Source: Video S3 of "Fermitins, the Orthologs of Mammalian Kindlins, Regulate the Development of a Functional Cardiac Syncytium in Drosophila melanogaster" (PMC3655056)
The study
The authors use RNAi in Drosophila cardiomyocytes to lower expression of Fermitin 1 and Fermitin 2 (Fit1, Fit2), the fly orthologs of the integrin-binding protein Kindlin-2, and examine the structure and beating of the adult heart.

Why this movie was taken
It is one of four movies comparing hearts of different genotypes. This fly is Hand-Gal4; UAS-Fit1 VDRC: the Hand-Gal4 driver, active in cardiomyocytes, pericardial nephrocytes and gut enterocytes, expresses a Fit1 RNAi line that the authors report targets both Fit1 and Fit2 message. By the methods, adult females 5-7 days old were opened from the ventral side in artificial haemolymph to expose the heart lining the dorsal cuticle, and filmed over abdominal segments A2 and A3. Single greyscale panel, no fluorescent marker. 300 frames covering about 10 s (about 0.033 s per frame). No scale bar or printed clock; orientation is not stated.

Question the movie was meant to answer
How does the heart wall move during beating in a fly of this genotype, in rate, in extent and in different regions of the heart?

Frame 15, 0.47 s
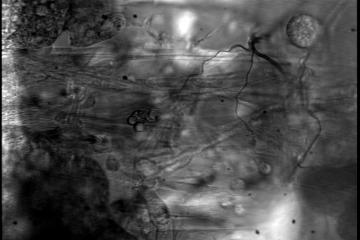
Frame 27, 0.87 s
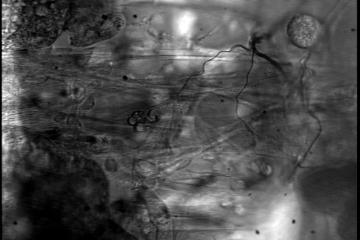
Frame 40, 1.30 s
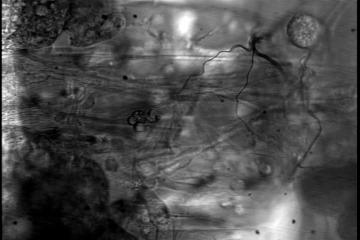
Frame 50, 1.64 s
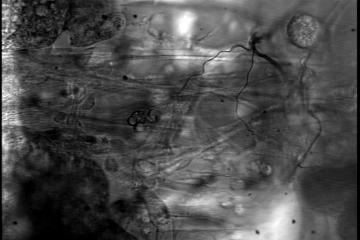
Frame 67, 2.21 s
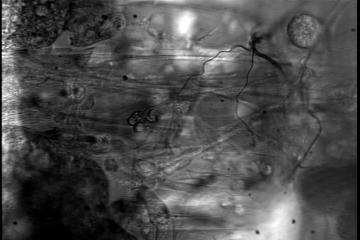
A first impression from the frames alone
Beats may come later when an unanswered end twitch falls in the rest. The five beat intervals containing a lone twitch are about 0.97, 0.92, 0.85, 1.08 and 1.08 s (mean about 0.98 s). The five without are about 0.95, 0.71, 0.85, 0.80 and 0.77 s (mean about 0.82 s). An unanswered twitch might therefore act on the tube by delaying its pacemaker, like the concealed conduction described in vertebrate hearts: an impulse that enters but evokes no beat. This would mean the lone twitches are not simply ignored. The main weakness is that the lone-twitch intervals are exactly the first five, so a slow drift in rate would give the same difference.

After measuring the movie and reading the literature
Lone end twitches do not demonstrably delay heartbeats
In one fly heart with weakened cell junctions, an end region sometimes twitches without a beat, and the rests holding those twitches are longer, but not by clearly more than chance would give.

The test that would settle this, timed stimulation of the heart's end or a long recording with matched times, cannot be run on a 10 s film. The best substitute came out against the claim.

In this one Fermitin-silenced heart the main tube beats 11 times while a patch of fibres at the left edge contracts on its own schedule. I separated the two motions by their spatial patterns. The left twitches are real: 16 discrete events of nearly equal size.

The first reader's ten intervals are right to about 0.01 s, but the sorting is not. The sixth interval also holds an unanswered twitch, 0.13 s after its opening beat. And the end slows rather than stops, from 0.46 s between twitches to 0.78 s and finally 1.04 s. Early there are about two twitches per beat, later about one, so lone twitches fall in the first half.

Does a lone twitch delay the next beat? Six intervals with one average 0.19 s longer than the four without (0.17 s as first sorted). Shuffled labels give p 0.014-0.040, and a regression including a trend leaves 0.28 +/- 0.10 s, or 0.20 +/- 0.13 s as first sorted. These favour a delay, but both ignore that longer rests have more room for a twitch. Randomising beat timing against the real twitch train already gives 0.09-0.105 s, and the observed value is unremarkable (p 0.18-0.19). Circular relabelling gives p 0.10. Twitch phase correlates with interval (Spearman 0.90, n 5), with the same bias; the time from twitch to next beat varies from 0.53 to 0.74 s.

Two other hearts with independently moving regions, S7 and S15, show no excess over chance in four comparisons, though events are few. S2 and S4 show no such independence.

A looser possibility remains. Nine of 11 beats follow a left twitch within 0.22 s and all 11 lie within 0.22 s of one (p 0.010-0.018), but the mean-distance test is not significant (p 0.16-0.19) and a simple driving rule mispredicts beats. Coupling is therefore untested, and so is whether these fibres are heart muscle.

The paper reports regional asynchrony (Figs 3B, 4), not this comparison; by a quartile measure like theirs, this movie is fairly synchronous (R2 0.76). Phase resetting is measured in human heart-cell spheroids (PMC12900431), and asynchronous contraction is known after Talin loss in flies (PMC4482443). Nothing new is established here.

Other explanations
1. Concealed conduction, a lone twitch delaying the tube pacemaker (about 7%). For: direction of the difference; 6 v 4 coefficient 0.28 +/- 0.10 s with trend included; residuals after detrending still differ by 0.05-0.08 s; in the first five intervals later twitches go with longer intervals (Spearman 0.90, p 0.04; Pearson r 0.72, p 0.17). Against: each is exposed to sampling bias (a late twitch needs a long interval); observed difference within the timing-randomised null; twitch-to-beat time varies 0.53-0.74 s; no excess in S7 or S15.
2. Slow drift alone. Against: residual sum of squares 0.098 for trend, 0.075 (5 v 5) or 0.054 (6 v 4) for a step. For: group and time correlate at 0.85-0.87, so they cannot be separated. May contribute.
3. Fully independent rhythms. Mean-distance test permits it, max-distance test speaks against it. Open.
4. Left fibres not cardiac (body-wall, alary or longitudinal muscle) or only a passive pull. Not excluded; some right-side tissue moves 0-4 frames after left twitches.
5. Imaging artefact. Disfavoured for the twitches: local, repeated, same-shaped events.

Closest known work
PMC3655056 (opened): nearest; same genotype and movies, regional asynchrony reported; interval-by-twitch comparison absent from what I read.
PMC4482443 (opened, passages): Talin depletion in larval fly heart gives asynchronous myocyte contraction and poor rhythm; no twitch-to-beat timing.
PMC12900431 (opened, passages): measured phase response curves in human heart-cell spheroids and modelled parasystole; this is the proposed mechanism, properly tested, not in flies.
PMC10719962 (opening only): clinical concealed conduction.
PMC7324573 (opening only): fly optogenetic pacing, a possible test.
Searches 27-29, 32-35, 38 returned no fly paper on concealed conduction. Left as new: nothing established.

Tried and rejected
Regional tube onset times, to see whether the two beats not preceded by a twitch travel the other way: sub-frame and confounded by overlap with left motion. Drive-plus-refractory rule at 16-19 frames: mispredicts beats. Linear detrending: leaves 0.05-0.08 s, not interpretable with n 10. Control S1 not opened (movie limit).

